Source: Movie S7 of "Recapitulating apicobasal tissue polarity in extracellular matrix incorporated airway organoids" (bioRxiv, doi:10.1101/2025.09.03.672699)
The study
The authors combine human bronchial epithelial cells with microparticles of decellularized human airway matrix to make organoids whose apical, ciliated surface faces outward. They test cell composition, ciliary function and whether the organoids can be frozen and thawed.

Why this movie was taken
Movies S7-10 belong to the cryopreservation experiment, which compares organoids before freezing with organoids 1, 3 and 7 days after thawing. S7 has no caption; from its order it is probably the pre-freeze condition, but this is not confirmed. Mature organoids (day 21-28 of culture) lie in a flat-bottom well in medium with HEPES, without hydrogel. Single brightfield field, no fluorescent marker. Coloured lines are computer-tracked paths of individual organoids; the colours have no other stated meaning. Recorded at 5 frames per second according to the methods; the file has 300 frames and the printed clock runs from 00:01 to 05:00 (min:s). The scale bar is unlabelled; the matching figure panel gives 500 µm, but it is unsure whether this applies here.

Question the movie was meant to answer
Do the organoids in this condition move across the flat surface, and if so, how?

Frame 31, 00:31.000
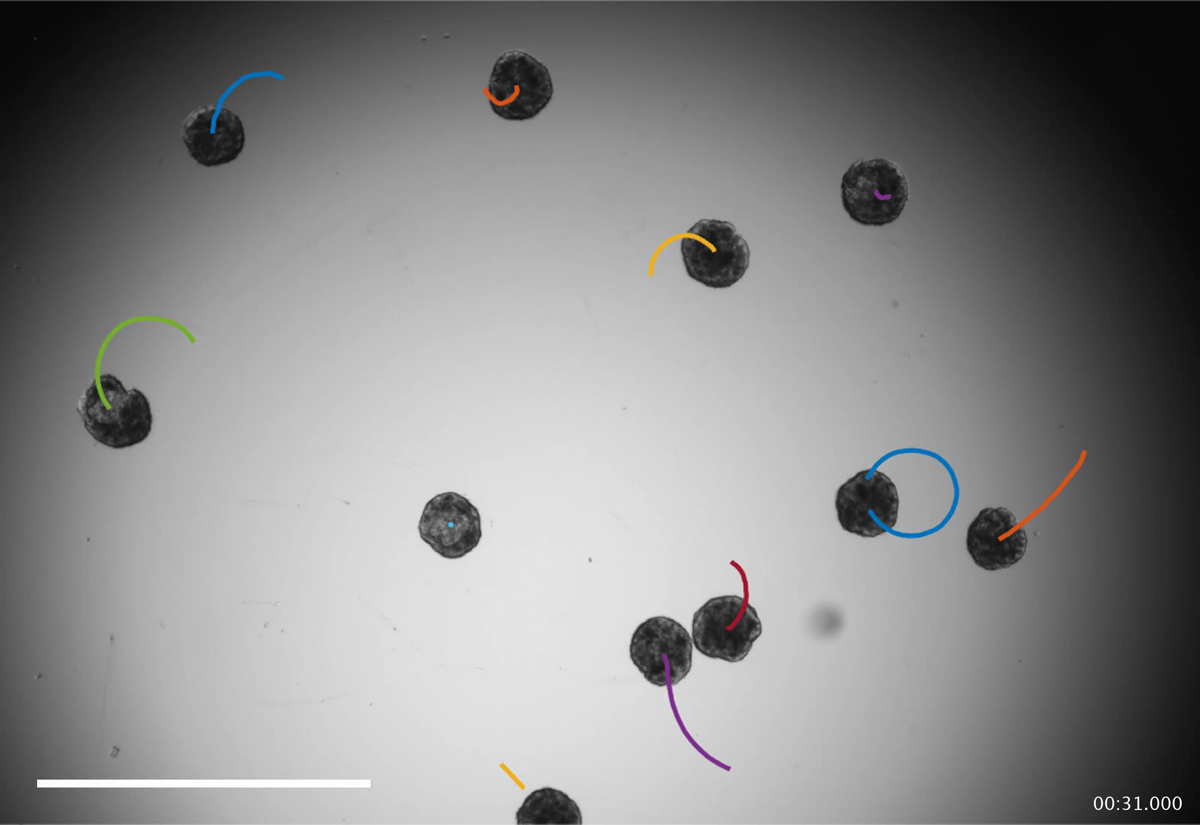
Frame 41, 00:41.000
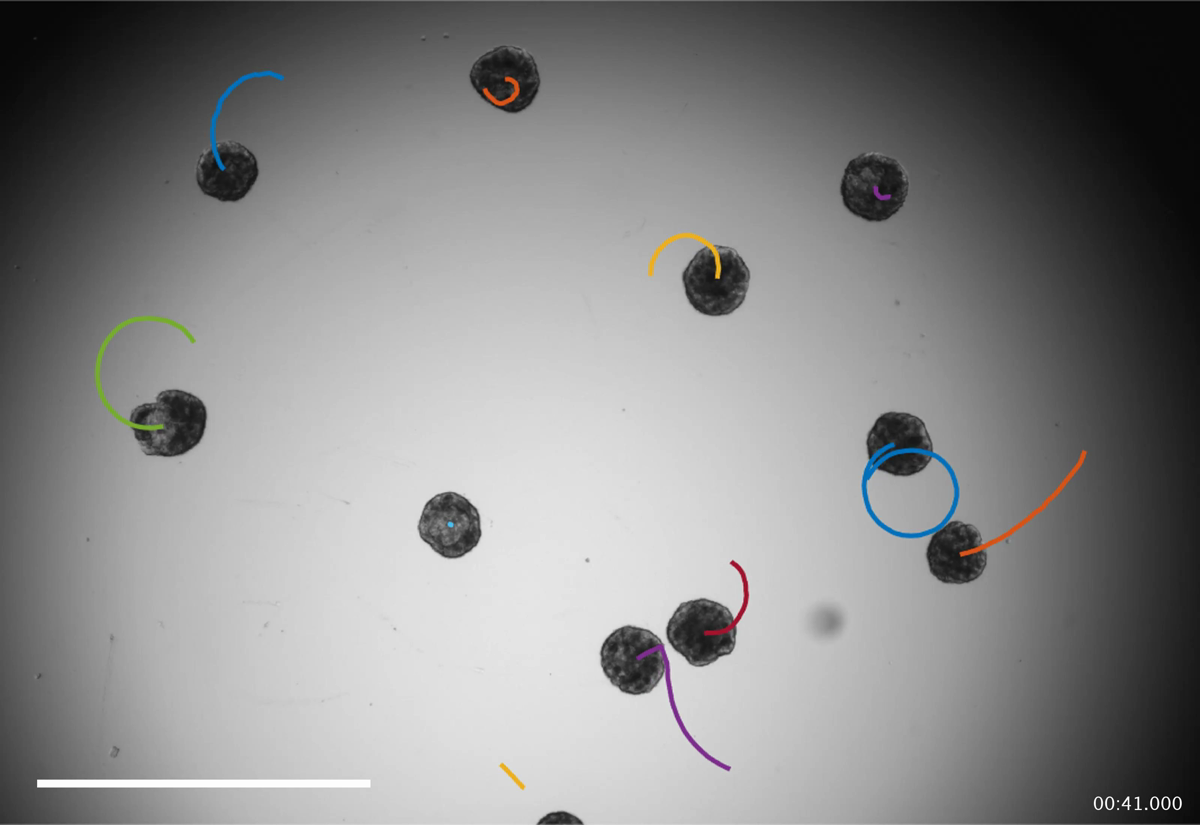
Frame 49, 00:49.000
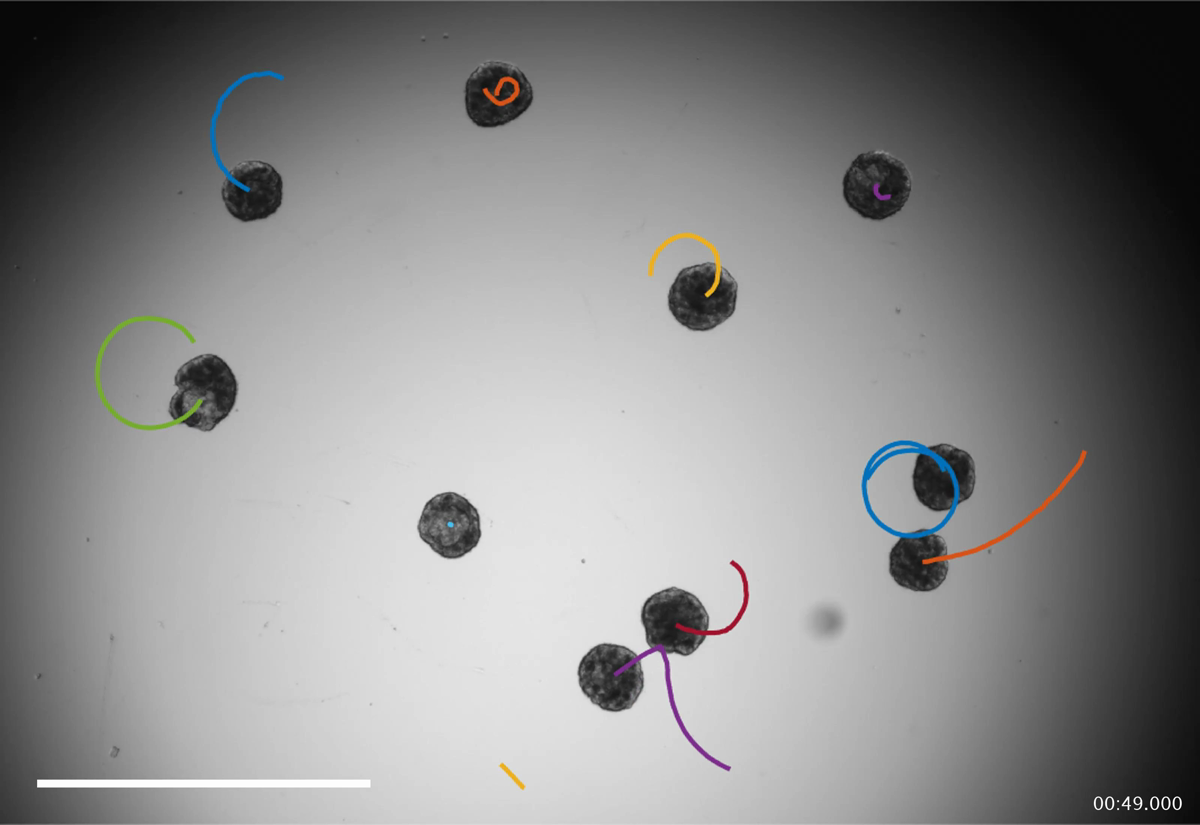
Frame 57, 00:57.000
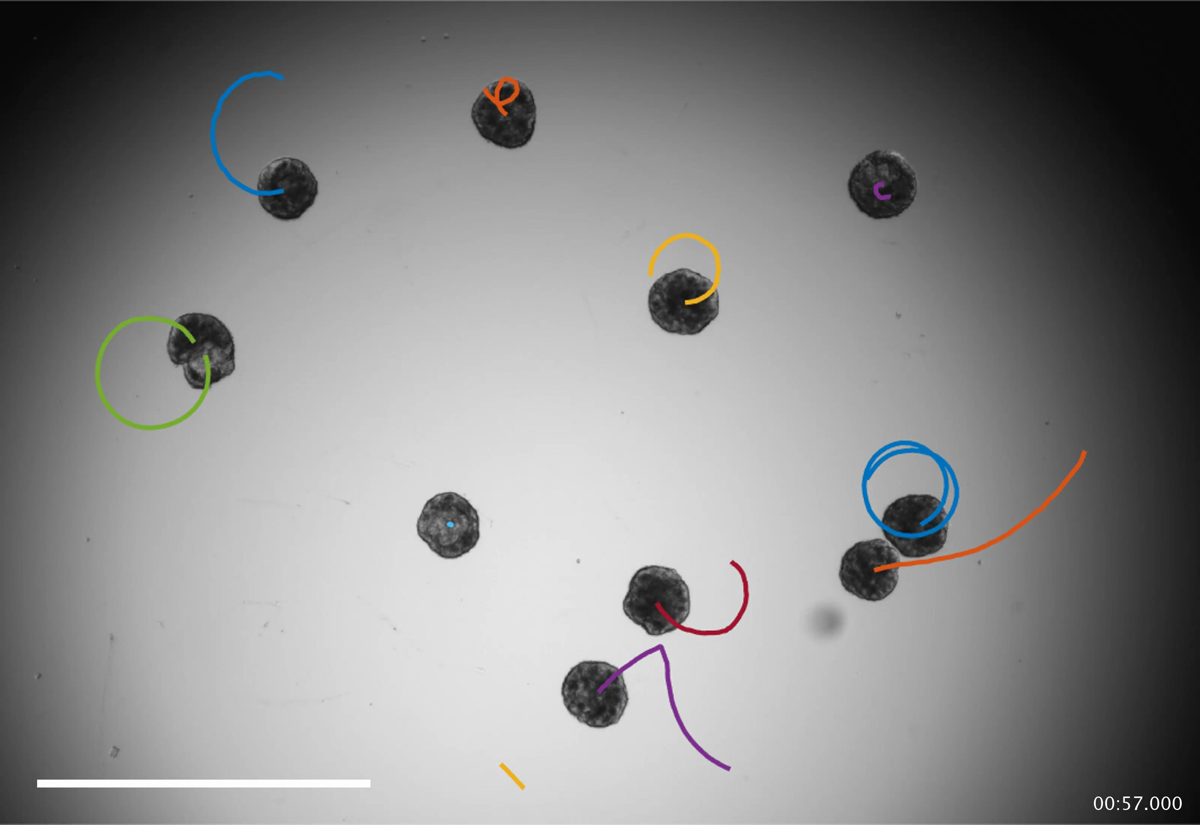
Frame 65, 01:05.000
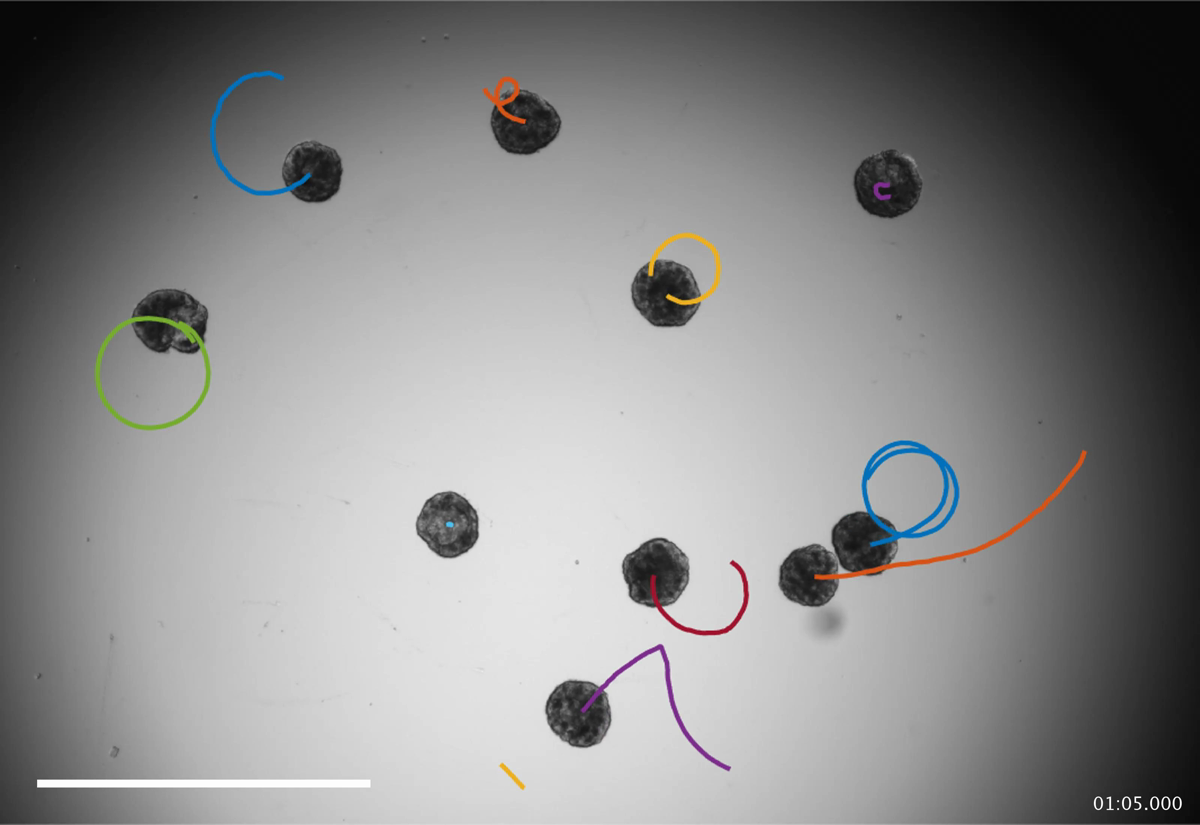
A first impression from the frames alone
A brief collision leaves a lasting change from curved to nearly straight swimming. Seen: before contact this organoid bends clockwise. At the meeting its path kinks sharply and a different surface pattern comes into view. It then runs nearly straight with little in-plane spin, long after clear medium separates the two. Inference: it rolled onto another face, so different cilia now work against the plastic. Swimming mode would then depend on resting orientation, with several stable states that can be switched mechanically. If so, a single track does not describe an organoid's ciliary capacity.

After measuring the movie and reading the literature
Bumped organoid turns over and swims straight
One ciliated airway organoid turned a new face to the camera while touching another, and afterwards it stopped spinning and swam straight until it left the view, but this is a single case and turning over has not been shown to be the cause.

Airway organoids whose cilia face outward drive themselves over plastic, usually in circles. The question was whether one brief contact changed how an organoid swims, and whether turning over explains it.

The decisive tests, rolling an organoid on purpose and mapping its cilia, cannot be run on these movies. The general test that could be run gives no support: in isolated organoids, spin changed clearly in 1 of 13 windows with a new face and in 11 of 112 with the same face, and median spin change was equal for both in a larger overlapping set. Dark-rim texture may blur this test.

The single event itself is clear. Before contact the body turned 3 degrees per frame, locked to a clockwise path turning 2.6 degrees per frame. The edges met at about frames 30-33. Between frames 32 and 37 the surface pattern stopped matching itself, then became stable as a different pattern. The early pattern matches frames 1-31 but not 37-97, and the late pattern the reverse, at any in-plane angle. The outline became rounder. After a short counter-turn, path turning was 0.2 and then 0.0 degrees per frame and the body hardly spun. By frame 90 the partner was over three diameters away. After about frame 98 the border cuts the body.

The partner kept its face (0.97) and spin (4.0 to 4.5), and again after a later cluster contact. Across S7, S9 and S10, 1 of 11 organoid records changed face: this one. Of the other ten, eight kept their spin, one changed it and one could not be scored; one of the eight nevertheless slowed about fourfold. So contact can alter motion without a new face, and no second turn-over was found in five other movies.

For this organoid, tipping onto another face remains the best reading, at about 0.55. Spin began to slow before the texture changed, so altered ciliary output or snagging stays open. Which cilia touched the plastic, and whether the states are stable, is untested.

The paper plots velocity and describes swirling and directional movement; no passage found discusses contacts or turning over. Fig. 6I identifies this movie as the pre-freeze field. Anthrobot work reports circular and linear modes and suggests collisions cause some changes; AggreBots link placement of ciliated zones to curvature; diatoms change curvature by switching contact site. What is left as new is one observed turn-over with a change of swimming mode, with its partner as control.

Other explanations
1. Ciliary output changed (mechanical response, mucus or debris, snagging) and the new face is incidental. For: spin slowed before the texture changed; same-face organoids change spin without contact in 11 of 112 windows, several during stalls; two same-face records changed spin or speed across a contact (S10 track 1, S9 track 1). Against: none shows spin loss with steady straight swimming and a new face together. About 0.3.
2. Deflection or flow from the partner with no internal change: explains the kink, not straight swimming out to 3.3 diameters or the new texture. About 0.08.
3. Spontaneous turn-over coinciding with contact: the texture swap sits inside the contact (frames 32-37). One event cannot exclude it; about 0.07.
4. Tracking, focus, compression, drift or swapped identity: the body is followed in every crop; S7 track 7 stays nearly still with texture match 1.00; frame differences show no splice, only a 5-frame rhythm. Focus alone would not change the outline as well. Rejected.

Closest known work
Nearest: PMC10811512 (Anthrobots; passages opened). Human airway apical-out spheroids move in circular, linear, curvilinear and eclectic modes; direct circular-linear transitions are nearly absent (0.2-0.3% per 30 s period), and conversions into the eclectic class are put down 'most likely' to collisions. Same: tissue type, modes, suggested role of collisions. Left as new: one body seen to show a new face during a contact and to swim straight afterwards, with its partner as control; not in the passages read.
PMC12467051 (AggreBots; passages opened): same flat-surface assay; placement of ciliated zones changes curvature and linear tendency; ciliated bodies repel each other. Differs: layout differs between bodies, not one body re-oriented.
PMC13056149 (gliding diatoms; passages opened): switching the part that touches the substrate abruptly changes path curvature. Differs: organism, motor, and not studied as a result of collision.
PMC11888266: AggreBots preprint, abstract only.

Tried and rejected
First segmentation script gave no output; replaced at half resolution. Pooled 48-frame windows: spin change 2.5 deg/frame for contact with new face (29 windows, 7 tracks), 1.0 for contact with same face (105), 0.5 without contact for both same face (831) and new face (112). The contact rows are not relied on, because windows overlap and many are still in contact; the no-contact rows count against the reading. Summed frame-to-frame texture shift gave only a few px, so no roll direction or angle is claimed. The organoid entering at the lower border from about frame 282 is too cut off to identify, so return to circling cannot be tested. The travelling blue and orange pair in S7, and the S8 straight swimmer that went round a near-stationary partner, stay close to a neighbour and were not used.

